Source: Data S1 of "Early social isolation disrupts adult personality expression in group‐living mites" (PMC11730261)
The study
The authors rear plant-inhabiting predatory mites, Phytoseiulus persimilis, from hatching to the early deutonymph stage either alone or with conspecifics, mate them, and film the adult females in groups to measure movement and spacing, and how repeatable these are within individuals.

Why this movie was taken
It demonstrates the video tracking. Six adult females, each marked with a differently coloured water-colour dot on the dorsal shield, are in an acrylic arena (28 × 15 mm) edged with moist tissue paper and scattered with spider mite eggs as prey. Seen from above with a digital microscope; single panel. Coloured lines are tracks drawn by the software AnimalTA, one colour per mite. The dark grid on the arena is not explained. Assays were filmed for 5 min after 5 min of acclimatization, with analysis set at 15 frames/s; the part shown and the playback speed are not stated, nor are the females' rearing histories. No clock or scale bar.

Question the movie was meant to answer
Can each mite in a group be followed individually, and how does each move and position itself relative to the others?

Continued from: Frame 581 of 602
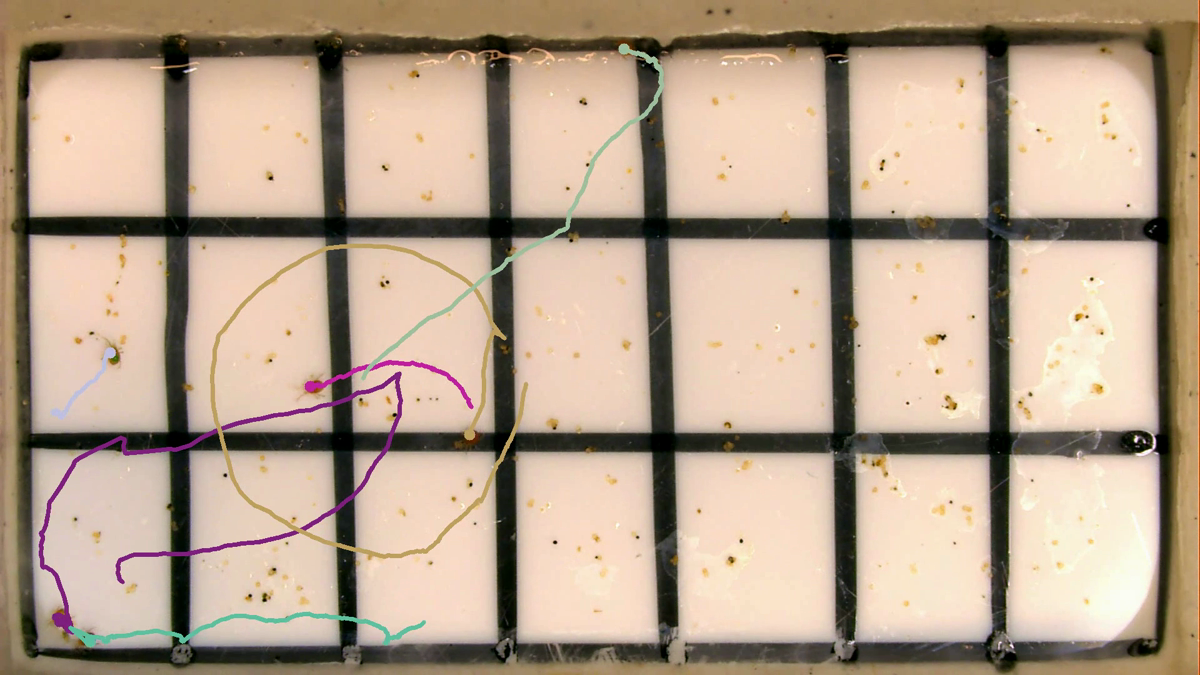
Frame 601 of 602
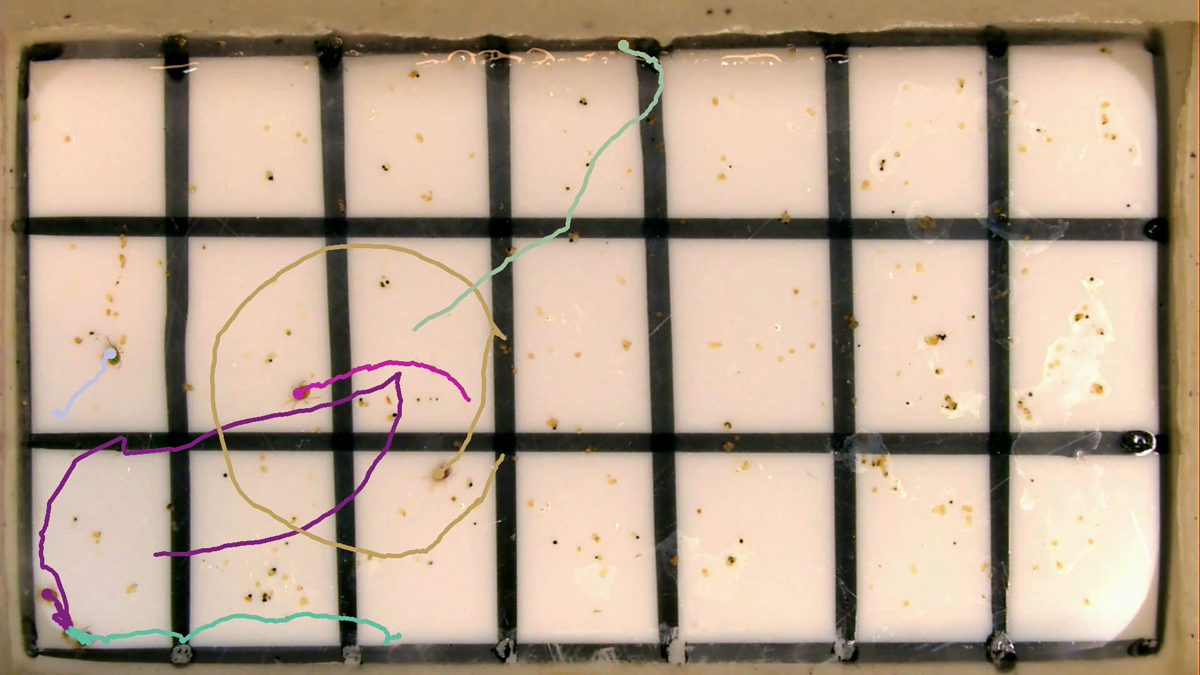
The corner pause ends with the withdrawing female walking off, this time without a run. The edge follower inches closer along the wet barrier and the gap holds near 0.8 mm; the other then turns away and moves steadily some 0.8 mm along the short edge, at a third or less of the speed of her two runs from the sitter, reopening the gap to about 1.4 mm. The edge follower stays beside the dark grain and does not chase. Once more the same female yields ground to a neighbour at about this range, now a slowly approaching one, which fits an individual readiness to give way. But she had waited beside this neighbour first and left slowly, so she may equally have finished at the grain. Contact is unresolved, and the tracking overlay hides much of both bodies here, briefly even throwing the edge follower's track about half a millimetre toward the other mite.

Elsewhere, search and rest continue independently. The second far-ranging female walks slowly but steadily for about 1.2 mm through her own loop, the sitter creeps about 0.35 mm, and the short-edge and central females stay put, perhaps feeding or resting. The individual tracks thus show loose spacing, with brief local departures amid largely independent searching.

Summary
Six adult female predatory mites share a patch of grains, probably including prey eggs. Each alternates walking with pauses that could be feeding, probing or rest. The species is eyeless and orients by odour and touch (PMC5587541), so the females presumably sense grains, barriers and neighbours that way. Real time is uncertain; at 15 frames/s the movie would last about 40 s.

Scattered at frame 1, the females split by frame 77 into fast walkers, slower movers and a sitter. Four shared the middle near frame 153. The gathering dissolved by 229: one walker left a grain cluster as another came up behind her, then turned and ran from the sitter at about 0.8 mm. The sitter began creeping around frames 275–290, as the second walker passed at 1.3 mm. The same female ran from the sitter again at about frame 391, at 0.9 mm, and walked slowly away from another female in a corner near the end. One female followed the wet edge, left and returned; another circled persistently. No chase was seen and no contact was resolved, so spacing stayed loose, with brief local departures amid mostly independent movement.

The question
Individual following: largely yes. Six tracks continue to the end without a visible swap. The overlays hide most paint marks, but the dark mark of the edge follower and the green mark of the short-edge female show beside them and stay with the same tracks. The limit appears in the corner: with two mites about 0.8 mm apart, the edge follower's track briefly springs about 0.5 mm toward the other mite (frames 575–583), which would add false distance and false proximity.

Movement and positioning: partly answered. Females differ clearly, from about 58 mm walked by the widest-ranging to about 6 mm by the sitter, but individuals also change state (frames 289, 357, 429). Neighbours often come within 1.2–3 mm without visibly reacting. The two sharp turns and runs happened at 0.8–0.9 mm, yet two females also lingered at 0.8 mm in the corner. One short group recording without rearing histories cannot show repeatability, effects of early social life or genuine avoidance.

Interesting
1. The same female was the one to leave in all four encounters closer than 1 mm (frames 183, 195, 391, about 590), from three different neighbours; the neighbours held their ground or crept on. Twice she ran, twice she only walked off. She may have a lower contact threshold, but she was also party to every close encounter, so the others' responses to one another were never tested. Confidence is high for the pattern, low for a trait. Test: refilm all pairings, with and without grains, at magnification resolving the forelegs.

2. The circling female turned the same way from frame 1, through about one and a half turns, before doubling back briefly at a grain cluster near frame 540, where she had stalled near frame 191; she then resumed the same turning. This could be area-restricted search or an individual turning bias. Confidence in the path is high, in its cause low. Test: track her alone, repeatedly, with and without eggs, and measure turning direction.

3. By frame 229 all six occupied one half of the arena; at 601 five remained there and the sixth was near the midline, although grains lay in both halves. Shared odours, a moisture or light gradient, or chance could explain this. Confidence is low. Test: rotate the arena, map eggs, and compare groups with solitary mites.

